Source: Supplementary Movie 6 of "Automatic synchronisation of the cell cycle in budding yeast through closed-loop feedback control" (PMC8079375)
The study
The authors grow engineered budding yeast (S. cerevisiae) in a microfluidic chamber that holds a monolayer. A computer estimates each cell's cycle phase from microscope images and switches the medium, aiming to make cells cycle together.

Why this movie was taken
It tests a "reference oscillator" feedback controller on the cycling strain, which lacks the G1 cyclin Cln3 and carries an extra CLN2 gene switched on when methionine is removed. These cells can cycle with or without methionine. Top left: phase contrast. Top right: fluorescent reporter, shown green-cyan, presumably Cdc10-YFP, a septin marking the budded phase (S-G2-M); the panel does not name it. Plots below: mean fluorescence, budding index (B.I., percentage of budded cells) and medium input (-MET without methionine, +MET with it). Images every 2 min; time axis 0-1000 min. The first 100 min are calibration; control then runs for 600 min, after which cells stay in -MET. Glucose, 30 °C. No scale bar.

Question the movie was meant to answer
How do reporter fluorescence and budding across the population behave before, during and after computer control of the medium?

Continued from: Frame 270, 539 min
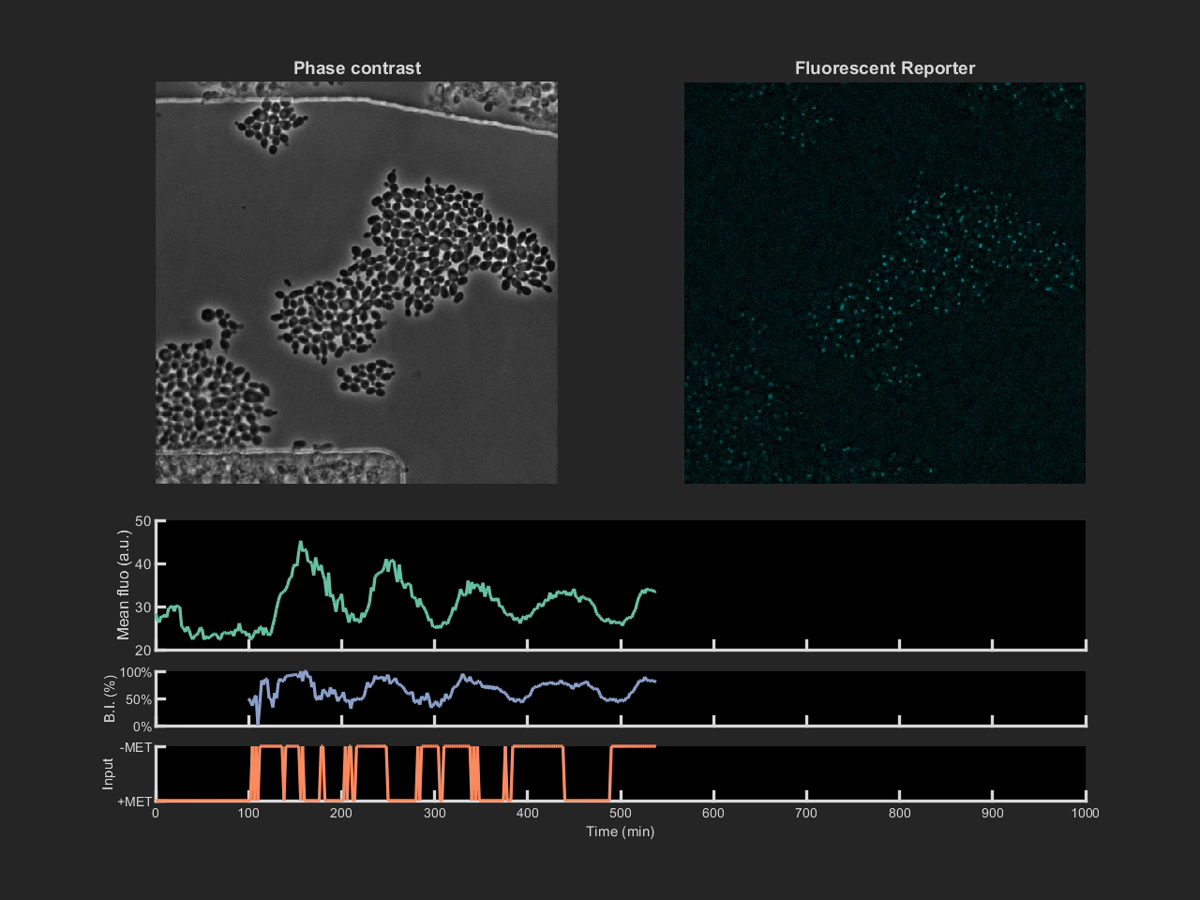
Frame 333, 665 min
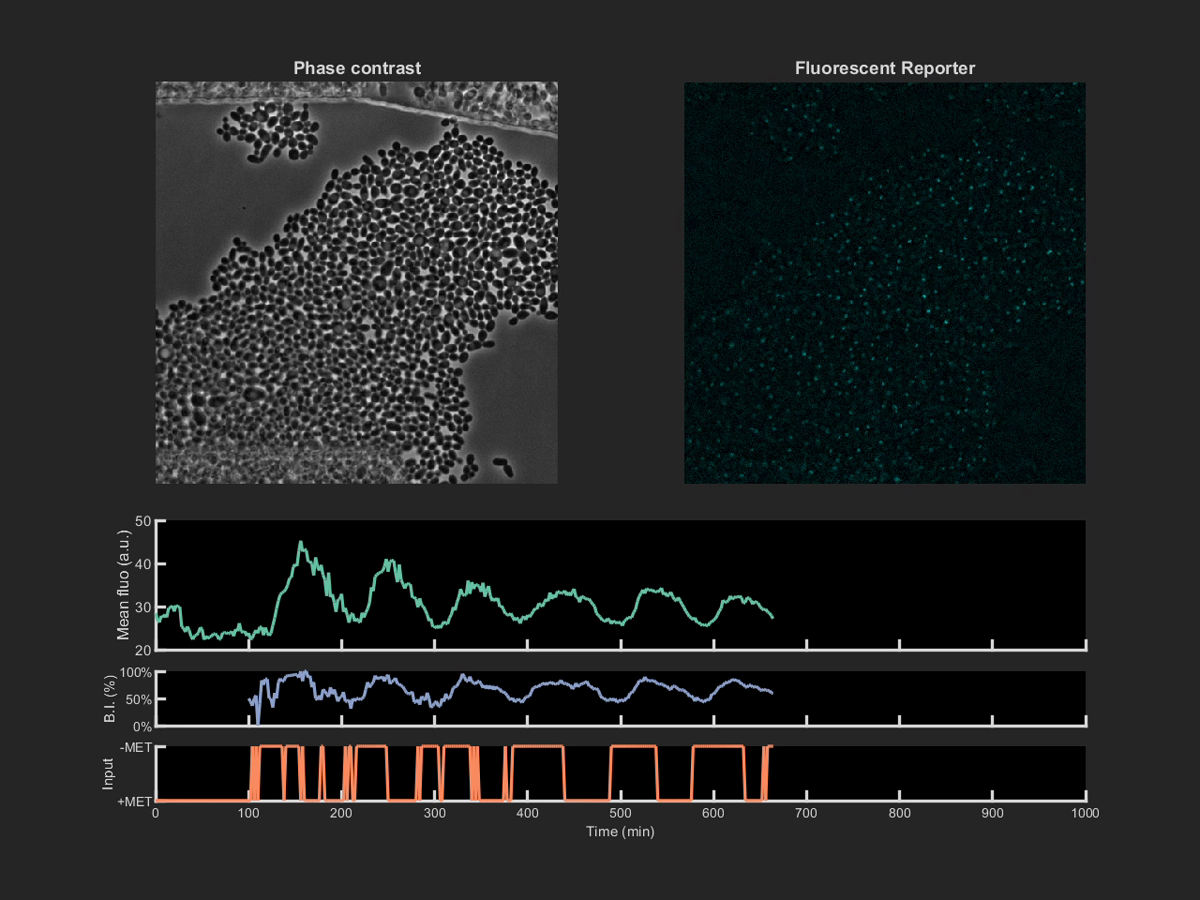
The population completes its fifth budding wave and passes the peak of a sixth, so coordination persists despite rapid growth. The budding index had begun falling before methionine returned at about 539 min; it continues to about 45%, and reporter to 26, near 590 min, as cells probably divide and dismantle their septin rings. Withdrawal at about 577 min precedes the rebound by roughly 15 min. That is no longer than the reported MET3 promoter lag of about 17 min (PMC2194624), so the first buds may come from cells already due at Start, with induced Cln2 probably drawing in the rest. Both signals peak near 625 min, still about 90 min after the previous wave. The index again reaches about 85%, so the slightly lower reporter peak need not mean fewer budded cells.

The decline to about 28 and 60% starts around when methionine returns at 632 min, so it probably reflects cells finishing division rather than CLN2 shut-off. Withdrawal resumes in brief switches from about 653 min, when many cells are still budded; only those already back in G1 should be advanced.

Proliferation has joined the colonies into a near-continuous sheet, and crowding has not visibly slowed the rhythm.

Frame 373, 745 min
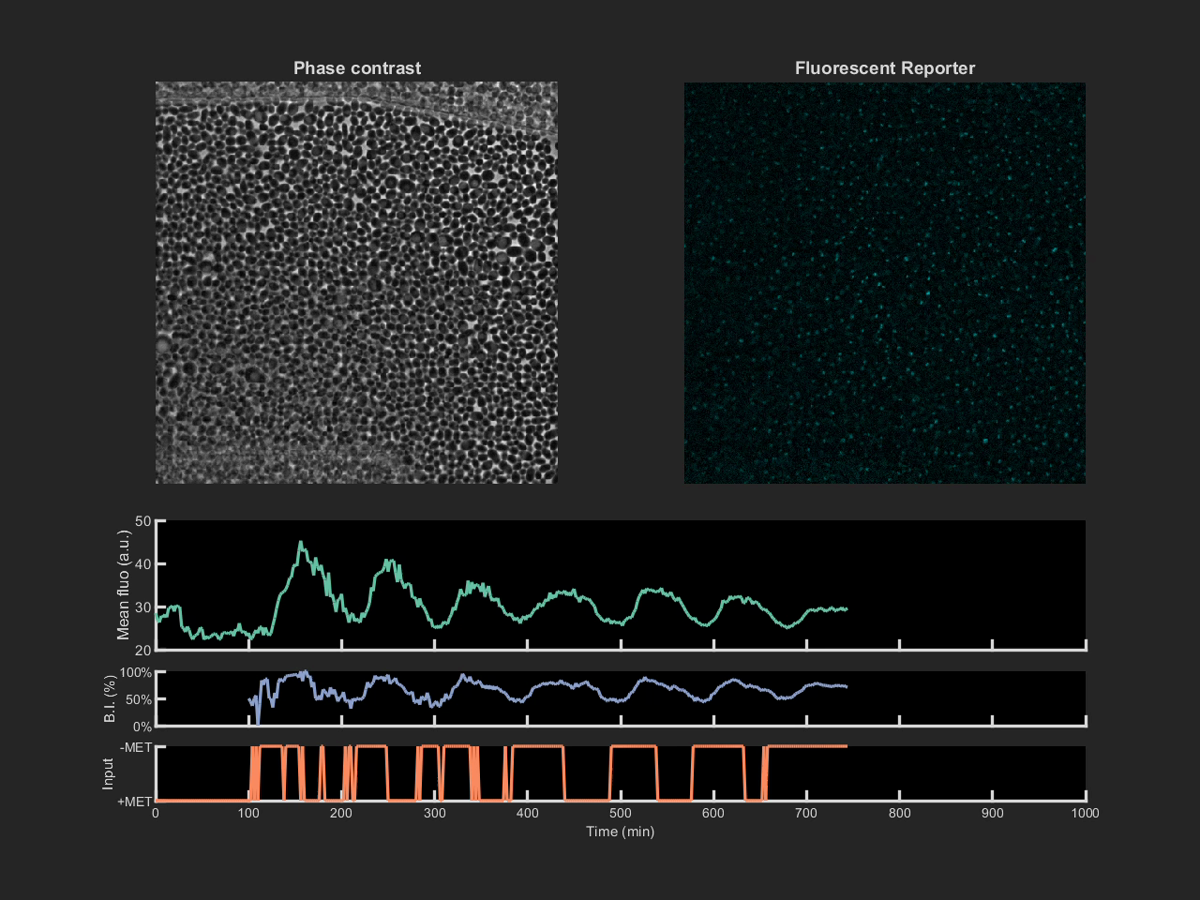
The population starts a seventh budding wave, but this one flattens instead of falling. Methionine stays out from about 657 min, yet reporter and budding index keep dropping to about 25 and 50% near 680 min, 90 min after the last trough. The reported MET3 promoter lag of about 17 min (PMC2194624) accounts for most of that delay; waiting for budded cells to divide could add to it. Reporter then climbs to about 29 by 705 min and holds there, while the index peaks below 80% and slips only to about 72%.

Control ends at 700 min with the medium already lacking methionine, so its loss shows only in what follows: no repression phase holds newborn cells in G1. Each cell probably now meets Cln2 as it leaves division and passes Start on its own schedule, so budding and division nearly balance. One plateau does not prove synchrony is lost, since the fourth wave was also broad during a long withdrawal.

Proliferation fills the chamber, so growth continues; crowding or uneven nutrient supply could also spread cycle times, and packed cells are harder to score.

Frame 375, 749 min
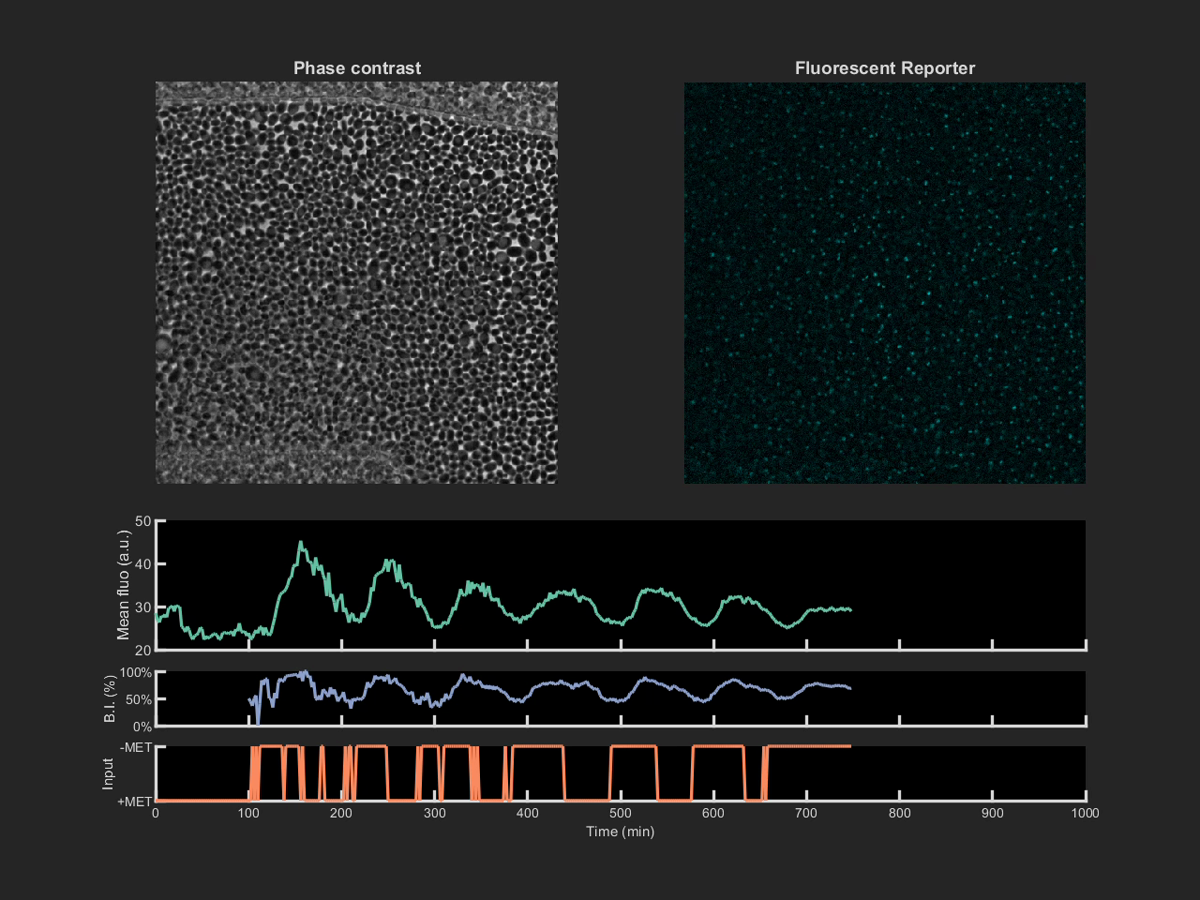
The population stays on its broad plateau, with budding and division still nearly balanced. Reporter holds near 29 while the budding index eases from about 72% to just under 70%. That step is within the trace's jitter, but it continues the slow decline since the peak and may mean divisions are beginning to outpace new buds. At the same stage of the previous cycle, about 70 minutes after the trough, the index had already fallen some 20 points from its peak to about 65%, against about 8 points now, so this wave is decaying more gradually.

Methionine remains absent, so newborn cells probably keep making Cln2 and re-enter the budded phase as others leave it. Septin puncta, if this is Cdc10, remain scattered throughout the sheet, consistent with mixed phases, though even a synchronous wave would be spread across space. Cells keep their close packing, as expected over four minutes. Whether a clear trough forms near 770 min will show how much synchrony survives.

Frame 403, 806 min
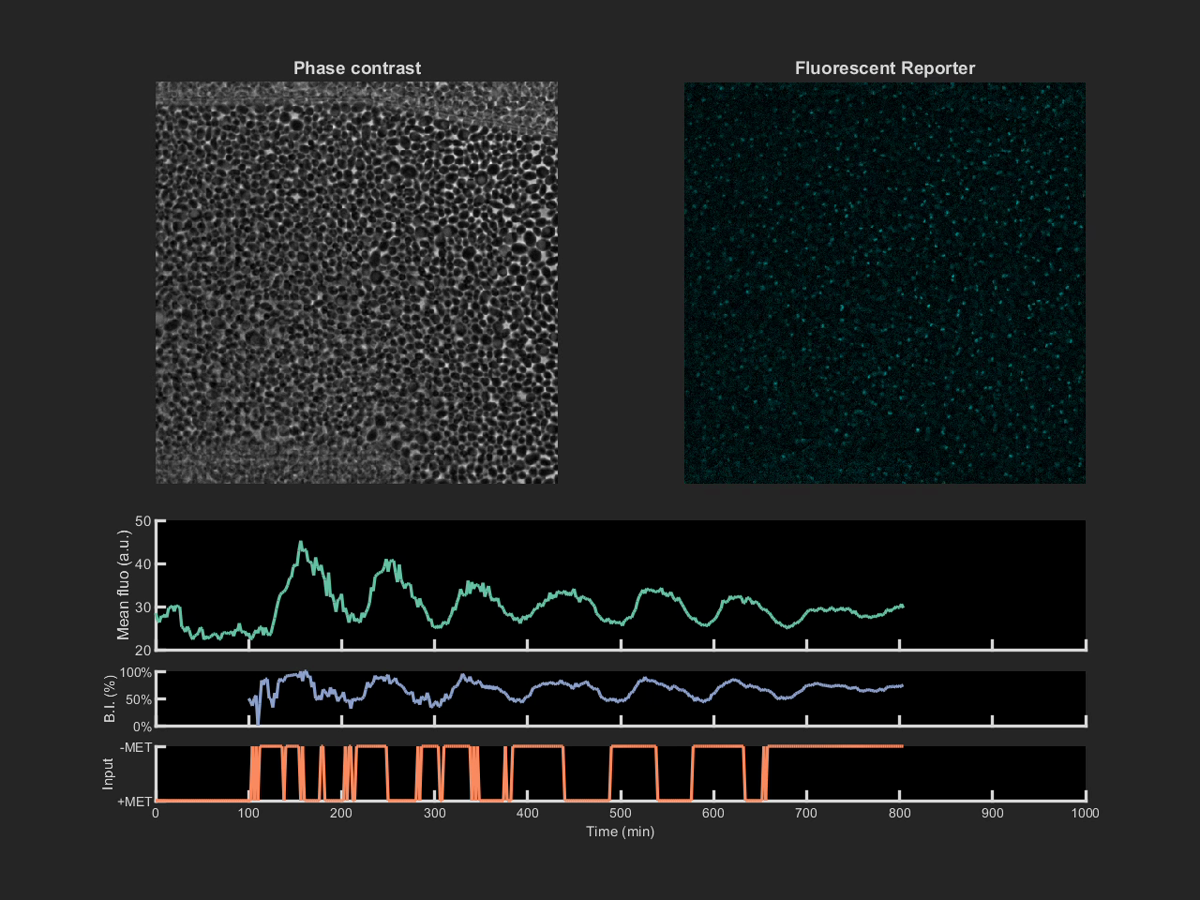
The population passes through only a shallow trough and starts an eighth, weak budding wave, so some shared timing survives but most cells no longer divide together. Mean reporter dips from about 29 to 28 near 770 min and recovers to about 30. The budding index falls from just under 70% to about 65% near 775 min, then climbs to about 75%, whereas under control its troughs reached 45-50%. The dip still comes about 90 min after the last one, so it is probably the fading remnant of the imposed rhythm, with cells cycling near that period on their own.

With methionine still absent, continuous Cln2 probably shortens G1, which would keep the budded fraction high even at the trough. Unequal mother and daughter G1 lengths then spread the phases. Synchrony was already weakening before control ended, during the long withdrawal from 657 min. The sheet stays packed, with cells shifting as neighbours grow; crowding could add to the spread.

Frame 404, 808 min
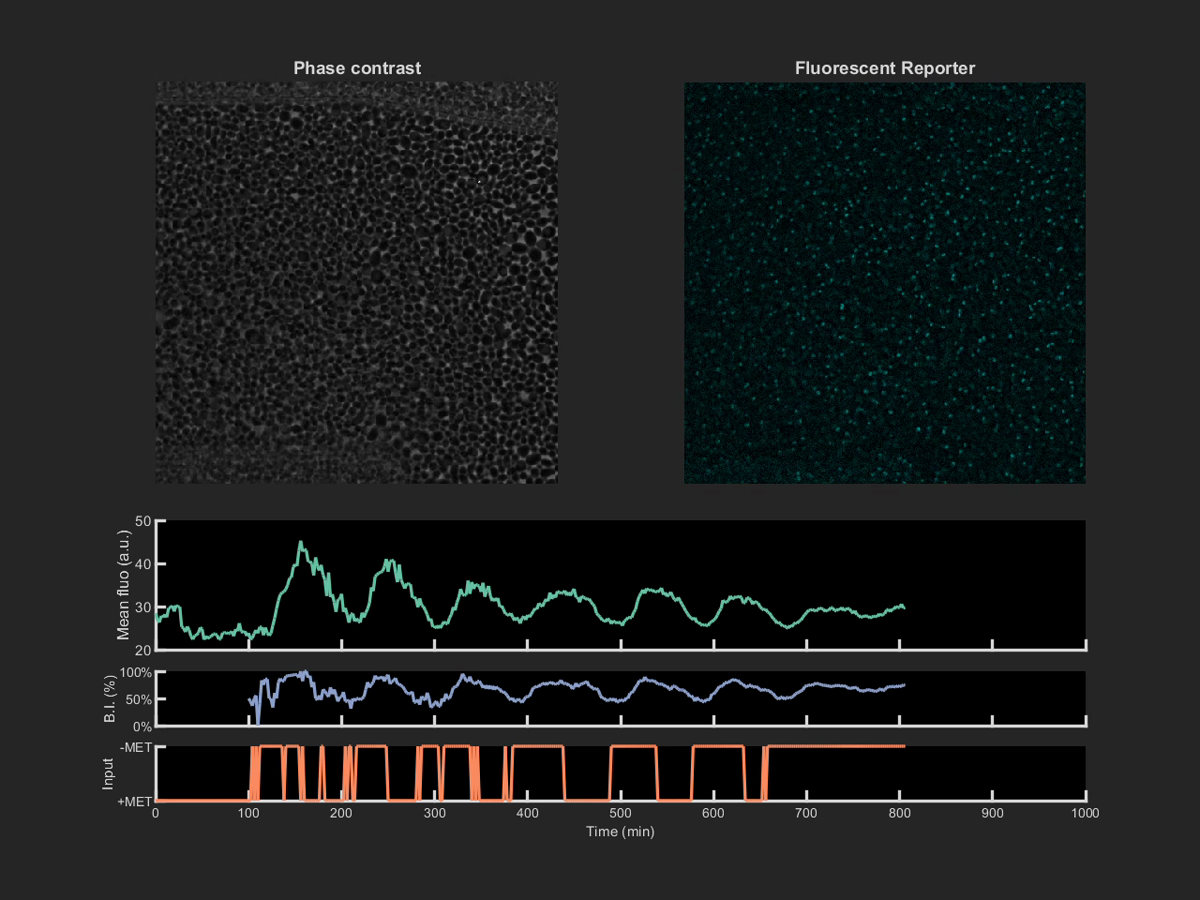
The cells did not visibly change state in these two minutes: the sheet keeps the same packing, and septin puncta, if this is Cdc10, remain scattered through it. The phase image darkens because a single bright pixel appears and rescales the display, so cell density and health have not changed.

Mean reporter holds near 30 and the budding index near 75%, leaving the population high on its weak eighth wave with about three-quarters of cells budded. Methionine is still absent, so induced Cln2 probably keeps moving newborn cells through Start at scattered times, largely replacing those that divide. Since control ended, the index has stayed within roughly 65-78%, which may be the range around which an unsynchronised population with a short G1 settles. Whether the index now falls again or stays flat will show if any shared rhythm remains.

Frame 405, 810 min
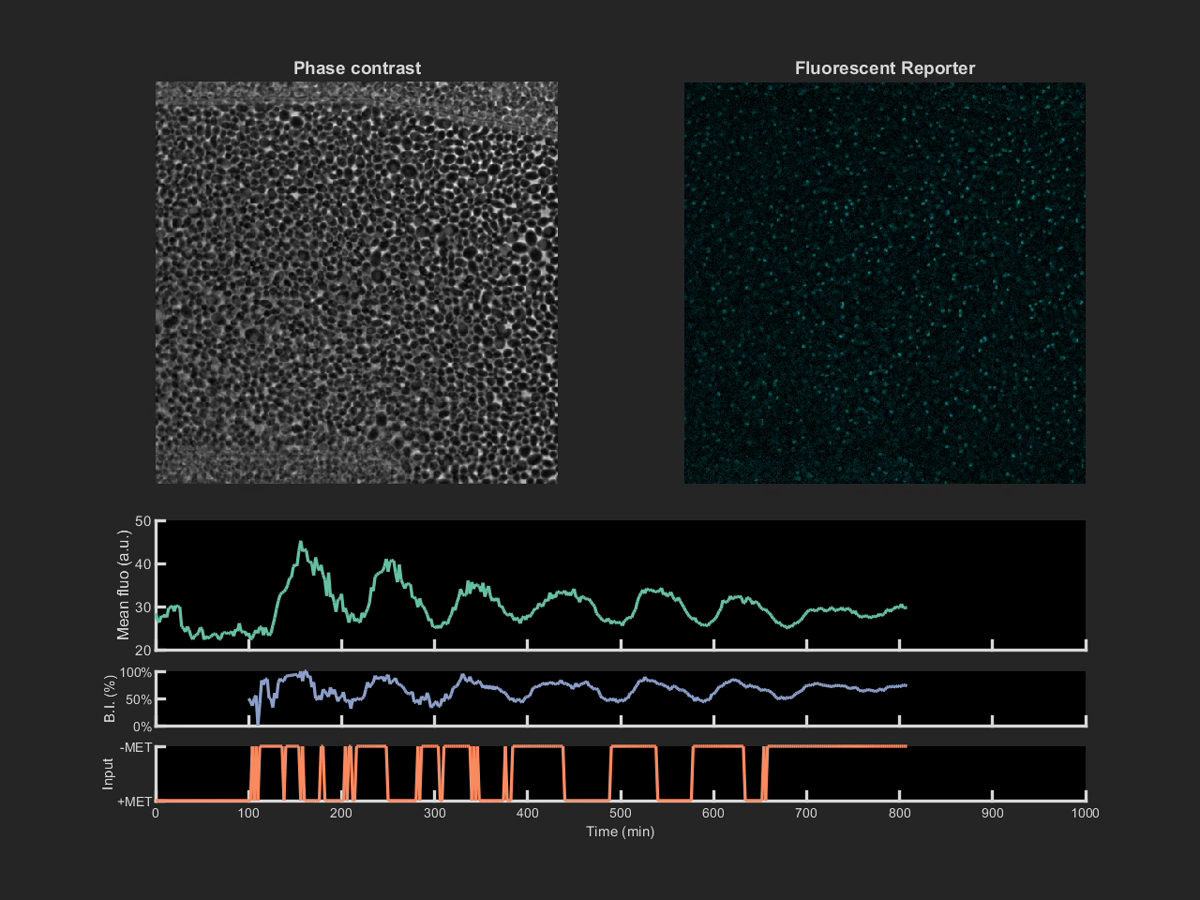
The cells again hold their state over two minutes, keeping the same neighbours and packing. The phase image returns to its usual brightness once the stray bright pixel is gone, confirming that the darkening at 808 min was a display effect and not a loss of cells or health.

Mean reporter stays near 30 and the budding index near 75%, so the population remains high on its weak eighth wave, with new buds still roughly replacing those lost to division. Methionine is still absent, so induced Cln2 probably keeps G1 short. Puncta, septin rings if this is Cdc10, remain scattered throughout the sheet, with no region visibly emptying of them.

Cells along one side are larger and more loosely packed than elsewhere, a difference already present at 808 min. Uneven crowding or feeding could therefore help spread cycle times, though the movie does not test this. If the 90 min rhythm survives, the next trough should come near 860 min.

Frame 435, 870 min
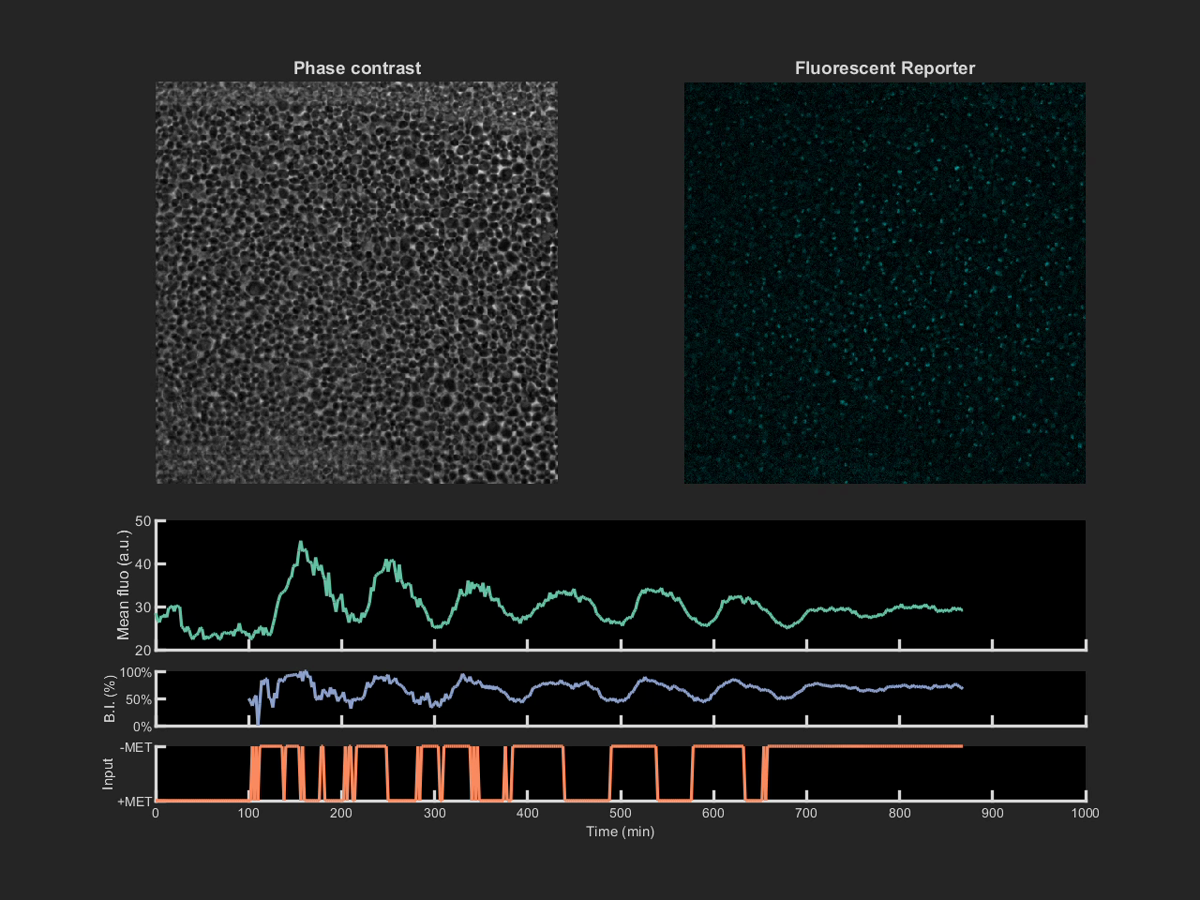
The population has nearly lost its shared rhythm: individual cells probably keep cycling, but their phases are now so mixed that new buds replace those lost to division. The clear trough expected near 860 min does not form. Mean reporter only wavers between about 29 and 30, and the budding index stays in the low-to-mid 70s before easing to about 70% by 870 min, a slip too small to call a new wave.

With methionine absent throughout, no repression phase realigns G1 cells, and steady Cln2 probably keeps G1 brief. If cells still divide about every 90 min, a budded fraction near 72% would imply roughly 70 min budded and 20 min unbudded, ignoring mother-daughter differences. Scattered septin puncta fit such a mixture.

Proliferation has probably not stopped: the sheet creeps toward its looser side, fastest near one corner at about nine cell widths an hour, and fills it with smaller cells while carrying some large ones out of view. Growth elsewhere in the sheet would push cells this way, so the flat traces do not suggest arrest.

